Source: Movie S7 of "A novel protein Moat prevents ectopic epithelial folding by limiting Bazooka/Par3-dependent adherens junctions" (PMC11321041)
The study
The authors study the Drosophila gene moat in early embryos, using a CRISPR deletion allele (moat 2A). They ask how cell adhesion and contractile myosin are patterned across the ventral epithelium, and how this relates to which cells fold inward at gastrulation.

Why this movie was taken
It follows the polarity protein Bazooka (Baz, fly Par3), tagged with GFP, in the mesoderm of living embryos shortly before gastrulation. Baz can gather in small puncta at cell-cell junctions, where it takes part in adherens junction assembly; Baz outside puncta is spread in the cytoplasm. Left panel: wild type. Right panel: moat mutant (moat-/-). Single channel, grey, brighter means more Baz::GFP. Confocal stacks, one every 30 s (z step 0.5 µm according to the methods for high-magnification Baz imaging). The printed clock (mm:ss) runs from 05:30 to 14:30; its zero point is not stated. Scale bar 10 µm.

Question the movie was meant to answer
How do the brightness, size and distribution of Baz::GFP change over time in each genotype, and do the two genotypes differ?

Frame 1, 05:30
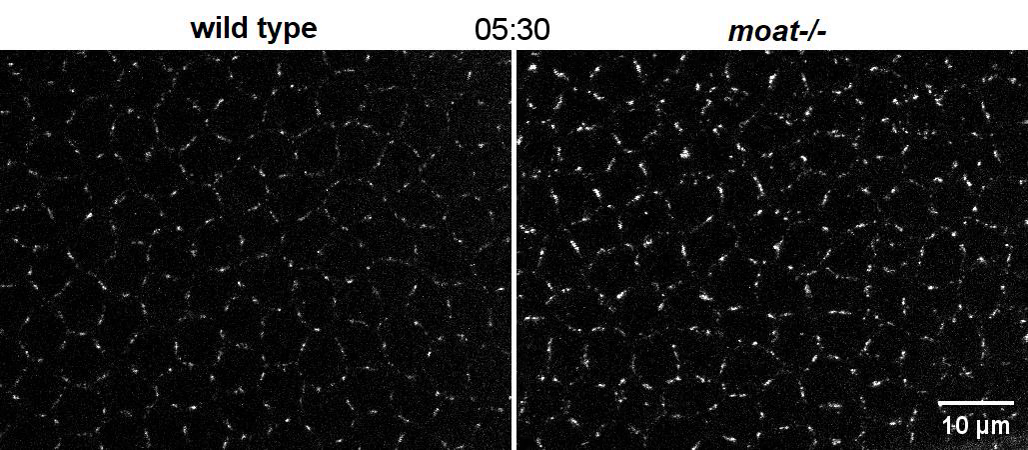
The ventral epithelium here is the prospective mesoderm, a sheet of newly forming columnar cells that will soon constrict apically and fold inward. In other work on this embryo, Baz gathers into submembrane clusters near the apical end of the lateral membranes and positions cadherin-catenin complexes there as spot adherens junctions. These spots later couple neighbouring cells and anchor contractile actomyosin. In the mesoderm, Snail is known to promote loss of these subapical junctions, while myosin contractility strengthens and shifts them apically, so the Baz pool reports a balance between assembly and disassembly. Comparing genotypes asks whether moat influences that balance before folding begins.

At this moment both sheets are still unfolded, with rounded-polygonal cells and no sign of constriction. In wild type, Baz::GFP already lies along the cell borders as many small, mostly dim puncta, leaving the cell interiors dark. In the moat mutant, Baz occupies the same borders but is concentrated in larger, brighter clusters, some merged into short bars, separated by weakly labelled membrane. The mutant therefore enters the movie with more clustered Baz, probably from greater assembly or less removal, although differences in developmental stage, focal depth or GFP level between two single embryos could contribute.

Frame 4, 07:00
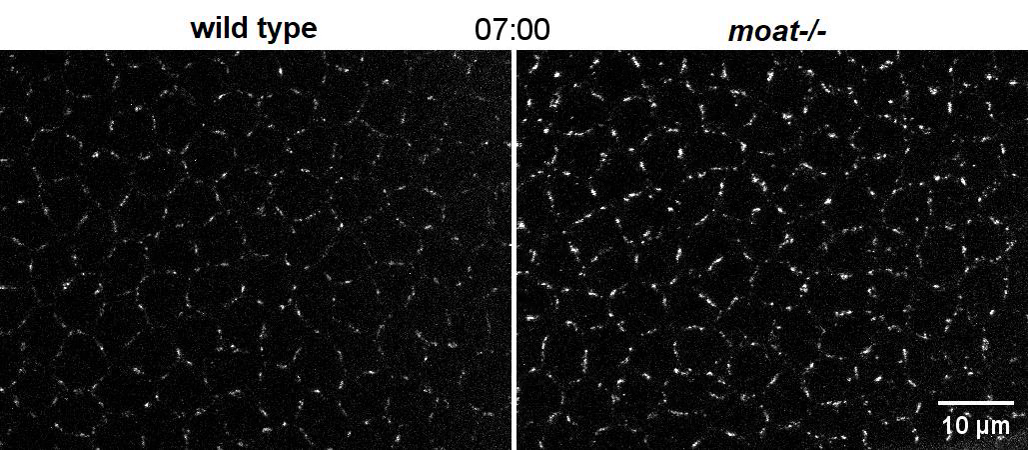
Both sheets are still in the assembly-and-turnover phase, with no apical constriction, and the difference between genotypes holds. In the mutant, several large Baz clusters can be followed through the whole 90 s on the same borders. They shift slightly and change shape: one short bar loosens into a row of adjoining spots. This persistence suggests that the clusters are fairly stable membrane assemblies whose subunits rearrange locally, rather than aggregates that form and dissolve within seconds.

A few mutant borders that carried scattered specks now hold short chains tracing the cell outline, probably because small clusters are captured or merge at the contact, though a slight focal shift could contribute. Across the sheet, however, mutant Baz is no better aligned and its clusters are no longer than at 05:30; the clustered pool rises only by about 5%. Wild-type puncta stay small and dim, flickering with only a few per cent change. So far, wild-type mesoderm shows neither a build-up nor obvious junction loss.

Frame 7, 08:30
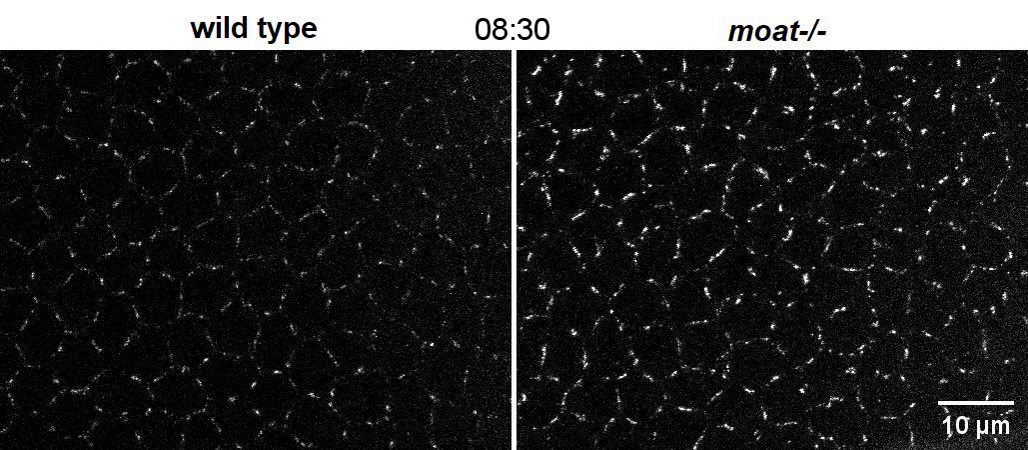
The two genotypes are starting to diverge, because the wild-type Baz clusters weaken while the mutant's hold. Wild-type mesoderm still outlines its cells with Baz, but the brightest parts of its puncta cover about a quarter less membrane than at 07:00, and many borders carry only fine, faint specks. The total clustered pool falls by only about a tenth, nearly all of it after 07:30, so the large puncta suffer first. This is an early sign that disassembly is overtaking assembly. Snail-dependent junction loss, known from other work [PMC7054018], would fit, but a small focal change would also dim the puncta.

Mutant cells keep bright clusters at a steady total, and slightly more of these are now short bars lying along the contact, with weakly labelled membrane between them. Neighbouring puncta have probably coalesced, or clusters have spread along the border, as would be expected if Baz is removed more slowly without moat. Cell outlines in both sheets remain wide and unconstricted, so the difference precedes visible apical constriction.

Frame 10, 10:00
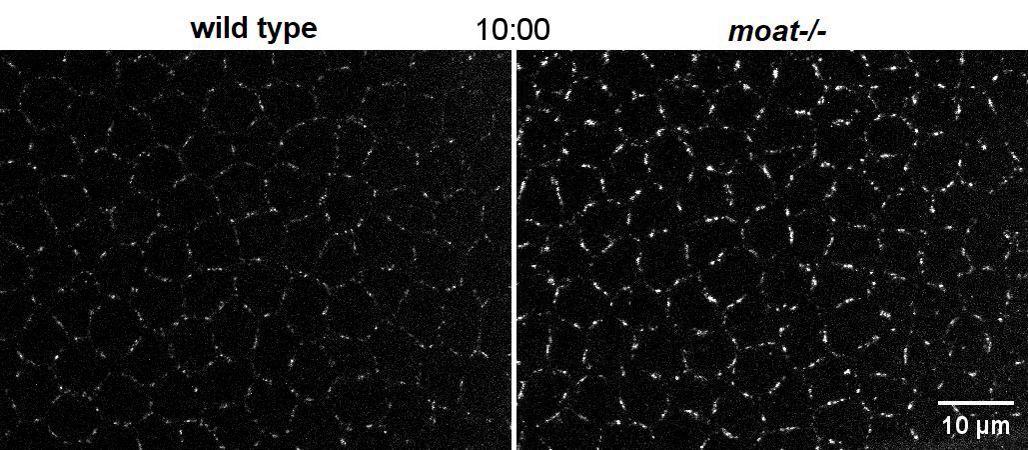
Wild-type mesoderm keeps a sparse junctional pool of Baz that fails to build into large clusters, while the mutant maintains its large ones. Wild-type borders still trace complete cell outlines, but mostly with fine, faint specks. The wild-type pool is level until 09:30, then falls by about a tenth in the last 30 s, more than it varied between the preceding time points. Removal therefore seems to proceed in modest steps rather than by sudden collapse, although one time point is weak evidence.

In the mutant, bright Baz stays on recognisable borders while its clusters remodel. One long bar keeps its place as its shape shifts, whereas a nearly continuous arc on another contact separates into a row of spots, so clusters both join and split. In other work, Baz self-associates and binds membrane lipids [PMC9290619], so local exchange could reshape clusters without emptying the contact. Losing moat probably shifts that balance toward retention, although focal shifts may contribute to shape changes. Neither sheet shows clear apical constriction, so folding is not needed for the difference.

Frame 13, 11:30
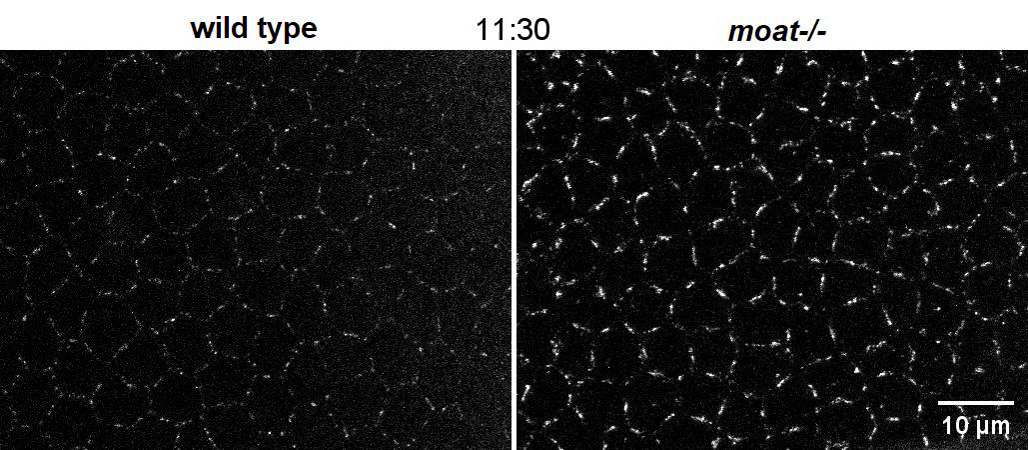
Wild-type cells now lose their larger junctional Baz clusters fastest, while mutant cells hold or slightly gain, so the gap between genotypes widens. Since 10:00 the wild-type clustered pool has fallen by nearly a fifth and its larger bright puncta by about 40%, most of it by 11:00. The contacts remain occupied by fine specks, as expected if large clusters shrink or fail to mature. The loss is similar in the part of the sheet with little haze, which strengthens the case for net disassembly, probably downstream of Snail, though a change of depth could add to it. Bleaching is a weaker explanation, since mutant clusters do not dim. Diffuse signal rises along one side of the wild-type sheet but peaks at 11:00 and partly recedes, so it is not good evidence that Baz is being released into the cytoplasm.

In the mutant, one bar stays on the same contact for the full 90 s, bending and breaking slightly, while nearby clusters lengthen or split within 30 s, and the clustered pool rises by several per cent. Large assemblies therefore outlast their own shapes, and moat probably limits how much Baz they gather or keep. Cells in both sheets remain broad, with no apical constriction.

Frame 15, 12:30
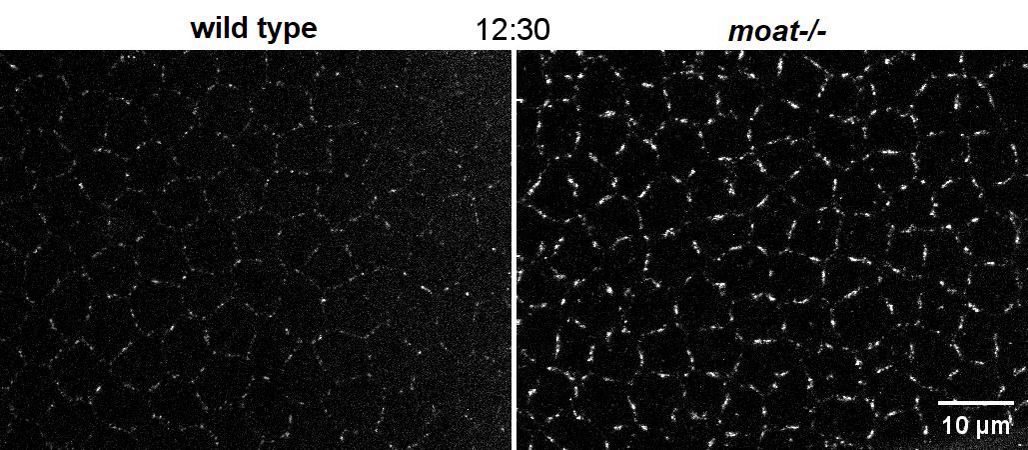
Wild-type mesoderm now holds its junctional Baz at a low level, while the mutant starts to enlarge an already bigger pool. Wild-type specks change by only a few per cent over this minute, so the steep loss of the preceding interval has largely stopped. Fine specks still trace most contacts, which suggests that slow removal is being offset by continued assembly or capture at the membrane.

Mutant clusters gain area, with about a tenth more bright membrane than at 11:30, mostly added after 12:00, and more of them are bars longer than 2 µm. Individual contacts do not all grow: several bars stay in place throughout, a curved cluster separates by 12:00 into a compact bar and a fainter strand, and a long bar on another contact shortens. Baz is probably being captured while it redistributes between dense clusters and the sparse membrane around them, although slight focal shifts could also change these shapes. Without moat, then, large clusters grow without filling the border into a continuous belt. Neither sheet shows clear apical constriction.

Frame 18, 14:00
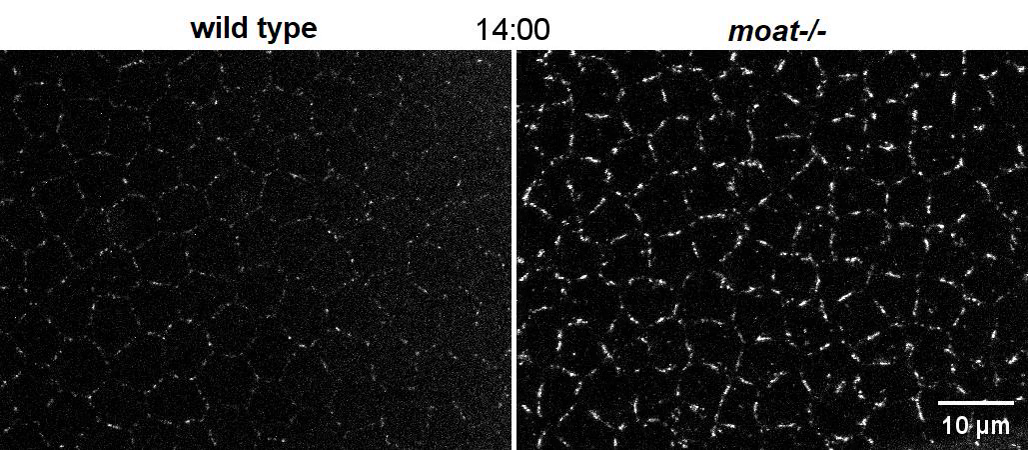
The mutant's junctional Baz keeps growing while wild-type mesoderm keeps only a low junctional pool. Wild-type specks dim slightly at 13:00, recover by 13:30 and dim again by 14:00, yet most contacts stay faintly outlined. Each small dip comes when the diffuse signal is higher, so depth probably contributes to the flicker; the level itself barely falls. A low balance of capture and removal therefore fits this interval better than continued steep disassembly.

The mutant's clustered pool rises by about a tenth, through longer and larger clusters more than through many new ones. Some compact bars can be followed on the same contacts for all 90 s, shifting or shortening only a little. Nearby, one contact that carried scattered specks has a longer beaded chain by 13:30, still present at 14:00, whereas other clusters fragment. Without moat, Baz is probably still being added to membranes that support large assemblies while it redistributes along them, although focal shifts could expose or hide parts of a chain. Cells remain broad in both sheets, so the difference still precedes clear apical constriction.

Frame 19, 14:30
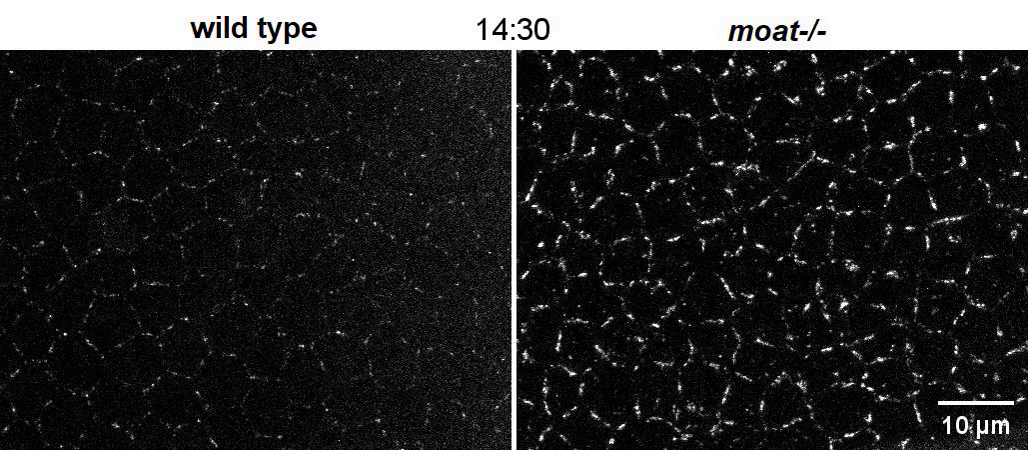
The mutant mesoderm adds slightly to its large Baz pool while rearranging it within single contacts, and wild-type mesoderm stays at its low, fine-speckled level to the end. Mutant clusters gain about 5% in these last 30 s, continuing the recent growth. A short cluster beside a cell vertex becomes a longer beaded strand along the same border. Elsewhere, several straight bars turn into broader or more compact, irregular patches. Baz subunits probably spread or regroup within these assemblies, although a contact tilting or shifting in depth could also make a thin bar look like a patch.

Wild-type specks still trace many cell outlines without regrowing into large clusters. The diffuse signal along one side of that sheet does not establish Baz release into the cytoplasm. Both sheets end with broad, unconstricted cells. Across the movie, then, mutant Baz clusters grow while wild-type clusters shrink, which fits moat limiting the assembly or retention of junctional Baz before folding, but one embryo per genotype cannot exclude differences in stage, focus or GFP level.

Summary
Baz is thought to cluster at subapical contacts and position cadherin-catenin spot junctions, so cluster size reports assembly balanced against removal. At 05:30, wild-type mesoderm outlines its cells with small puncta, while the moat mutant already has larger, brighter clusters holding about twice the signal. Wild-type puncta weaken from about 08:00, fall fastest between 09:30 and 11:00, and then level off; by 14:30 the clustered pool is about 40% smaller, and mostly fine specks remain.

The mutant pool moves the other way. It rises slowly until about 11:00 and faster after 12:00, ending about 45% higher, mainly because clusters enlarge, lengthen into bars and line up along contacts. By the end the mutant holds nearly five times the wild-type signal. Clusters stay on recognisable contacts over 90 s while they split, lengthen and regroup, without forming a continuous belt.

Snail-dependent disassembly, known from other work and normally opposed by myosin contractility [PMC7054018], could explain the wild-type decline, and moat may contribute to it. Cells in both sheets remain broad, so the difference precedes visible apical constriction.

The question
Wild-type Baz puncta dim, shrink and become fewer (05:30, 08:30, 11:30), then stay low (12:30, 14:30) but still trace most cells. Mutant clusters start brighter and larger (05:30), then become more extensive along contacts (11:30, 12:30, 14:30). The genotypes therefore differ throughout and diverge with time, consistent with moat limiting junctional Baz.

The movie shows this difference clearly for these two embryos but answers only partly whether moat causes it. There is one embryo per genotype, and stage, GFP level, depth and display scaling could contribute, although scaling that is constant within each panel could not by itself produce opposite trends. The movie cannot separate faster assembly from slower removal, nor show whether lost wild-type Baz enters the cytoplasm.

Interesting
1. Mutant Baz is already more clustered at 05:30. Moat may act earlier than this window, or the mutant embryo may be older. In Movie S9 of the study, whose marker and tissue are not named in the panels, a wild-type and mutant pair start with similar faint puncta and the mutant's become larger over 20 min, which would fit gradual divergence if the marker is comparable. I am confident of the difference, not the cause. Imaging from early cellularization, aligned by furrow depth, would test this.

2. Clusters keep their contact while changing shape, and the wild-type pattern persists over 90 s nearly as well as the mutant's. Baz may exchange within a marked membrane domain, perhaps held by cadherin or actin, with moat affecting how much Baz gathers there more than where. I am moderately confident, because focal shifts also alter shapes. FRAP of single clusters with two-colour Baz and E-cadherin imaging, in both genotypes, would measure exchange and retention.

3. Diffuse signal along one side rises abruptly in wild type at 10:30–11:00, as clusters are being lost, whereas in the mutant it peaks near 08:30–09:00 and then falls while clusters grow. Baz may shift between cytoplasm and junctions in opposite directions, but wild-type clusters begin to fade before the haze rises, and tissue curvature or a change of depth could produce it. Confidence is low. Unscaled full-depth stacks with a membrane marker, quantifying junctional and cytoplasmic Baz per cell, would decide.

